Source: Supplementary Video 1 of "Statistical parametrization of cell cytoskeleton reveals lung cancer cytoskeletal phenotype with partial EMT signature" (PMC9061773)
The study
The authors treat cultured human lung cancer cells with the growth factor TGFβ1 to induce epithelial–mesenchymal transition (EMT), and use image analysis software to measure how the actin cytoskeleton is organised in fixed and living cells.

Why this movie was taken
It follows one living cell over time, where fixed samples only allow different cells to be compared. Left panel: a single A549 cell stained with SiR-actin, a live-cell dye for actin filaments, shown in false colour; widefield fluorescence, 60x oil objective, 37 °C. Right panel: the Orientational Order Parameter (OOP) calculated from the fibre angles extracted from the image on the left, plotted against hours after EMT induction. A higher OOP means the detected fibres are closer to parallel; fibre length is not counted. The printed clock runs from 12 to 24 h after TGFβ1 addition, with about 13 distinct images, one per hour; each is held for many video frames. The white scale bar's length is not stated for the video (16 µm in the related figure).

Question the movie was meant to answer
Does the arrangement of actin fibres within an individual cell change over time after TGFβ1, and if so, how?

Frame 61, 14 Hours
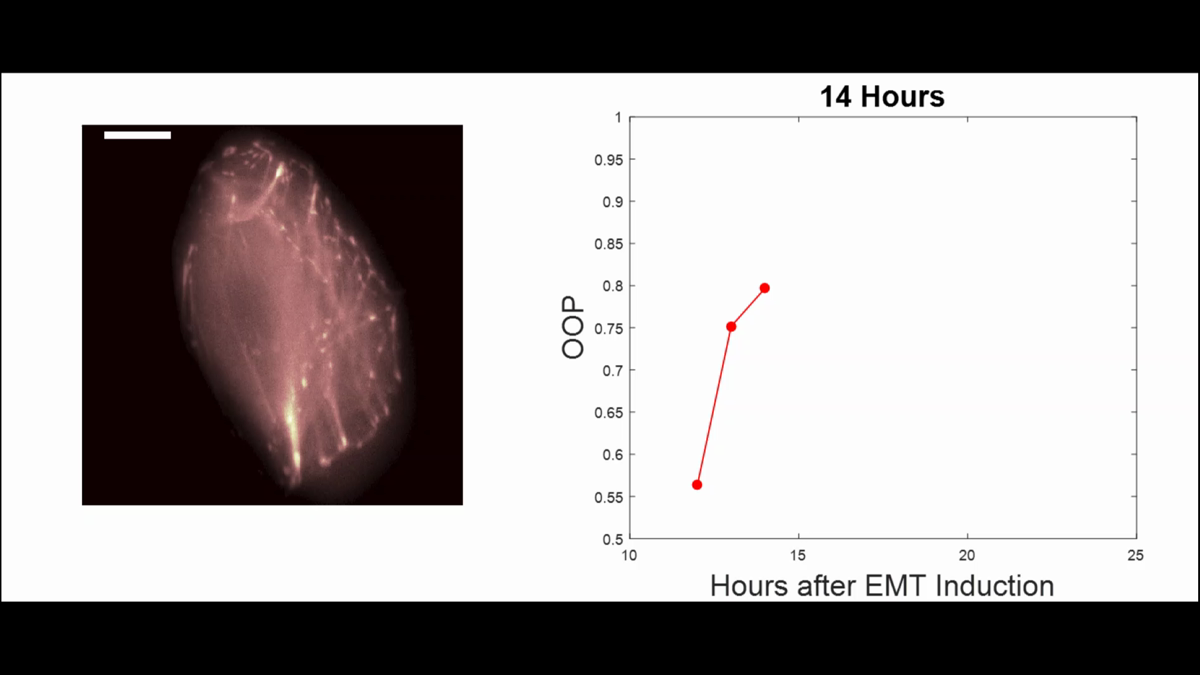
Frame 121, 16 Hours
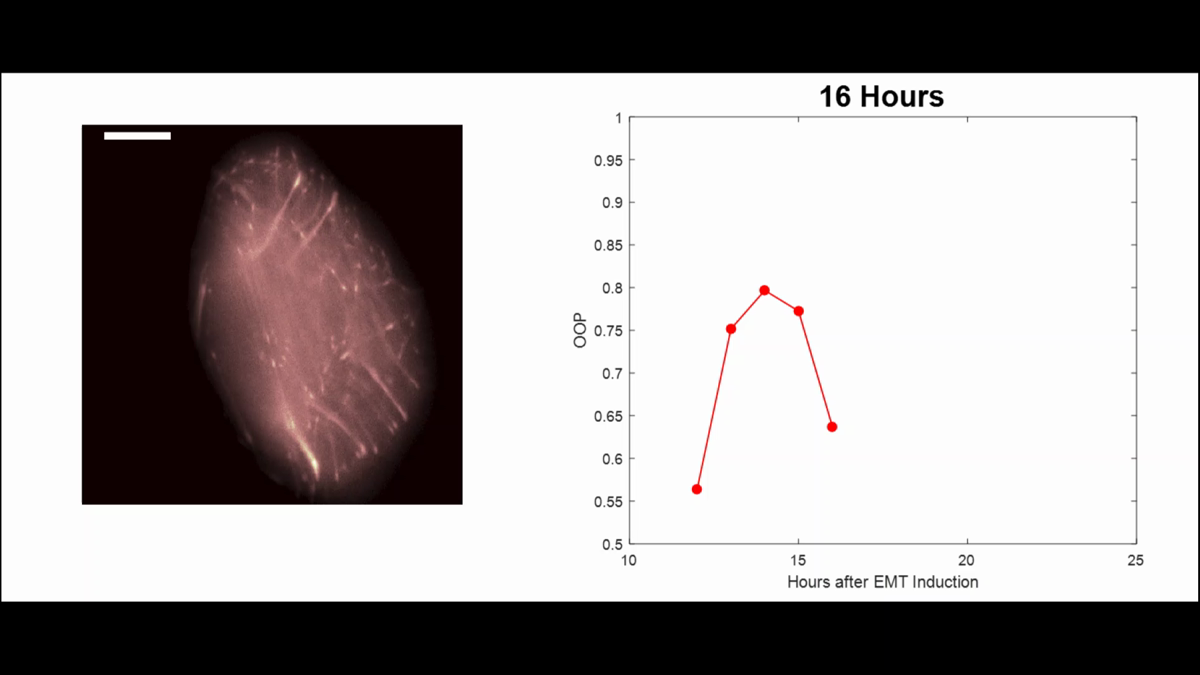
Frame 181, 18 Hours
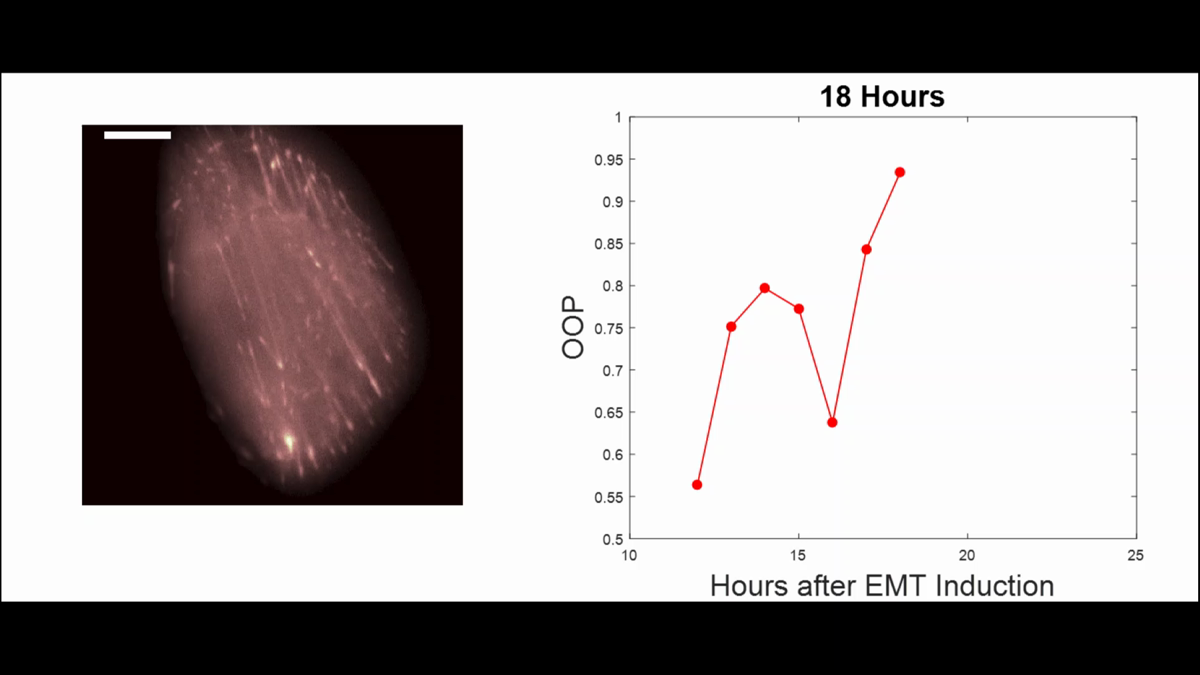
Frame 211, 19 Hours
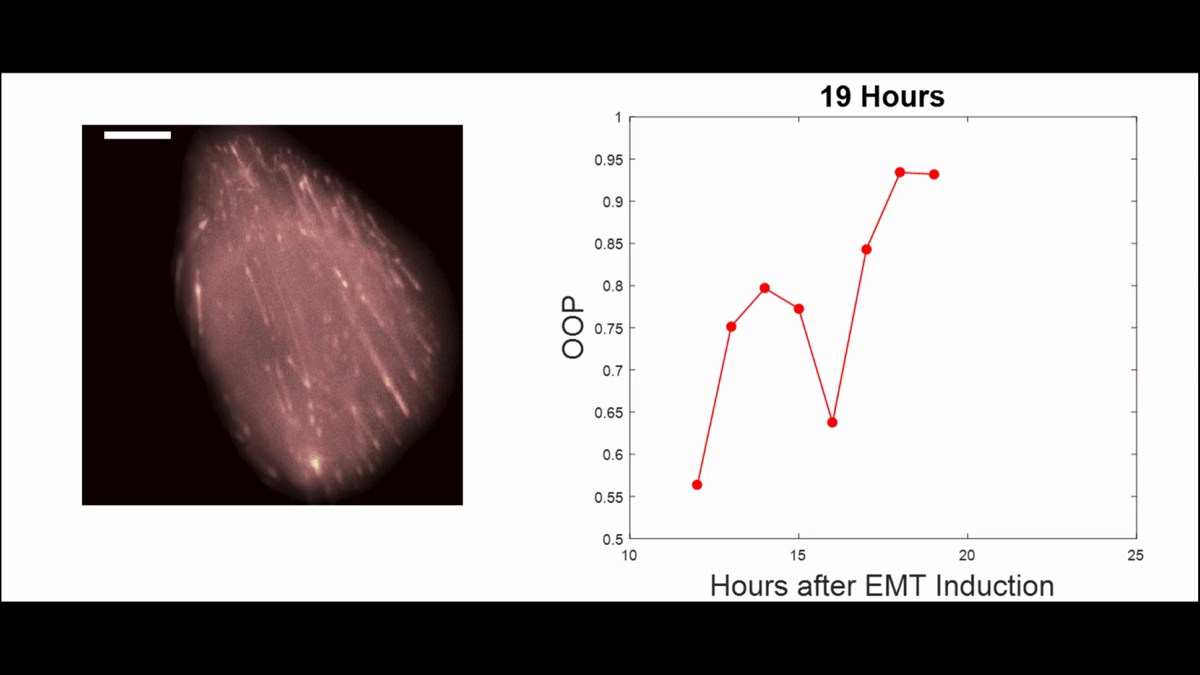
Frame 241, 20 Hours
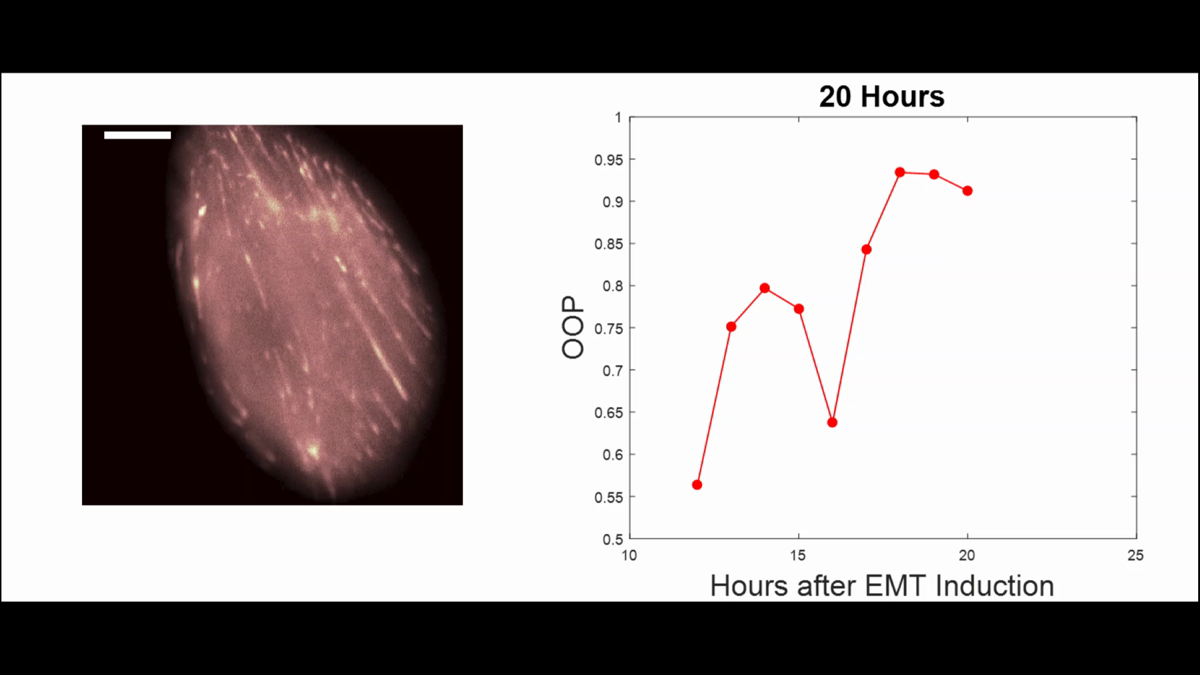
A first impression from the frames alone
Oblique bundles swing into the shared axis while their outer margin spots stay put. Seen: at 14-16 h the broad-end bundles lean across the long axis. At 17 h they are kinked, with steeper fibres beside them. At 18 h straight fibres near-parallel to the rest leave what look like the same margin spots. OOP goes 0.64, 0.84, about 0.93. Inference: if the spots are adhesions, the directional conflict is settled at the inner ends, either by re-linking or by new fibres growing from old anchors, without releasing the outer anchors. The kinked 17 h state suggests a sideways pull part-way along the bundles. This differs from the simple picture in which realignment needs adhesion turnover.

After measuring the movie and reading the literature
Edge anchors may outlast actin cable realignment
In one lung cancer cell changing shape after TGFβ1, two slanted actin cables disappear while bright spots stay near their outer ends; a new cable along the cell's shared direction clearly starts beside one of these spots, and a third slanted cable loses its spot altogether.

When a cell's actin cables become parallel, it may discard the adhesions holding badly oriented cables, or keep them and change what is attached. The first reader saw two oblique bundles at the broad end "swing into" the common direction while their edge spots stayed put. The deciding tests, an adhesion marker and minute-scale imaging, do not exist for this cell, so the mechanism cannot be told.

The spots stay near. The field jumps each hour, about 30 px from 17 to 18 h; I aligned frames on spots in the opposite half, where 11-24 matched per step against 1-3 by chance, and upper-half spots gave the same shift within about 2 px. A moves about 7 px and B's outer tip about 8 px over five hours, near 2 µm if the bar is 16 µm. Identity is less secure: only 7 of 17 neighbouring spots have an 18 h partner within 4 px, and A is 5.2 px from its nearest (17% chance), whereas B's tip is 1.5 px away (1%).

The swing is not seen in either bundle. A leans at -24 to -28° until 17 h, then a fibre at +34° is there. B leans further from the final axis (-8, -22, -32°) before fibres at +10 and +22°. Both are kinked at 17 h, when a steep fibre from another margin spot joins A's bundle. This favours replacement, but an hour could hide a pivot.

A ridge test with positive controls shows a fibre on the new axis leaving A (96th-98th percentile of random points) but not B's tip (78th-80th). Each streak appears as two spots by 18 h, yet the inner ones are not shown to be bare.

Alignment does not avoid turnover. A third oblique bundle, L1, loses its spot (contrast 102 to 8, 14-18 h), and three margin spots appear at 17 h. So a spot remains at 2 of 3 oblique bundles and demonstrably bears the new fibre at 1 of 3. Nor do the upper bundles explain the OOP curve: order elsewhere also dips at 16 h.

The source paper proposes that dorsal fibres and arcs become ventral fibres; its single-cell plots do not follow anchors. In U2OS cells, adhesions tied through dorsal fibres to arc ends turn and align with the arc while central ones disappear (PMC4714978). Retained anchors under changing fibres are therefore a known kind; what remains is one possible instance in one TGFβ1-treated A549 cell.

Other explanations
1. New adhesions beside the old ones, the old ones left as remnants or lost (about 27%). For: 10 of 17 upper-right spots have no close partner at 18 h; A's nearest 18 h spot is 5.2 px away (17% chance); N1-N3 appear at 17 h; L1 lost. Against: B's tip matches within 1.5 px from 17 to 18 h (1% chance).
2. True pivot of the same bundle about a kept anchor, its inner end dragged sideways (about 20%). For: kinks in 2 of 2 bundles at 17 h, A joined to a steeper fibre; turning of adhesions tied through dorsal fibres to arcs in U2OS cells (PMC4714978). Against: no intermediate angle at A; B turned the wrong way first. A sideways force is not tested.
3. Artefact of drift, focus or display (about 3%). Drift up to 34 px is real but removed with independent spots; focus similar.

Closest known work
Nearest: PMC4714978 (Tojkander 2015, opened, passages). In migrating U2OS cells, focal adhesions linked through dorsal fibres to the ends of a fusing arc turn and align with it to give a straight ventral fibre, while adhesions of central dorsal fibres shrink and disappear. Same: some anchors kept as fibre direction changes, others lost. Differs: adhesion marker and live adhesion tracking there; no TGFβ1. Left as new: only that something similar may occur in a TGFβ1-treated A549 cell (1 cell).
PMC6432717 (Jalal 2019, opened, passages): radial fibres anchored at adhesions tilt, swirl and become parallel in fibroblasts on patterned islands; EMT in HaCaT and NBT-II did not give the chiral stage. Here no cell-wide swirl of spots.
PMC9922260 (2023, opened, passages): tilt of radial fibres from edge adhesions.
PMC10719275 (2023, opened, passages): A549 after TGF-β, co-aligned fibres and live vinculin before versus after EMT; no anchor followed through realignment found.
PMC9061773: source paper.

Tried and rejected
Whole-frame and upper-half correlation locked to zero on fixed frame edges and the scale bar; replaced by spot matching with random-shift controls. The loose angle test does not separate anchors from random points; replaced by a ridge test with positive controls, which B's tip fails and which does not confirm bare inner spots. Rejected: gradual swing into the axis (0 of 2); the broad end alone driving the OOP dip and rise; alignment without adhesion turnover (L1 lost, N1-N3 new). My earlier statement that both anchors beat a 10% chance rate was wrong for A and is removed. First spot-contrast script returned nothing, rerun as a check. Registration after 19 h has no held-out check, so later anchor fate is not claimed.

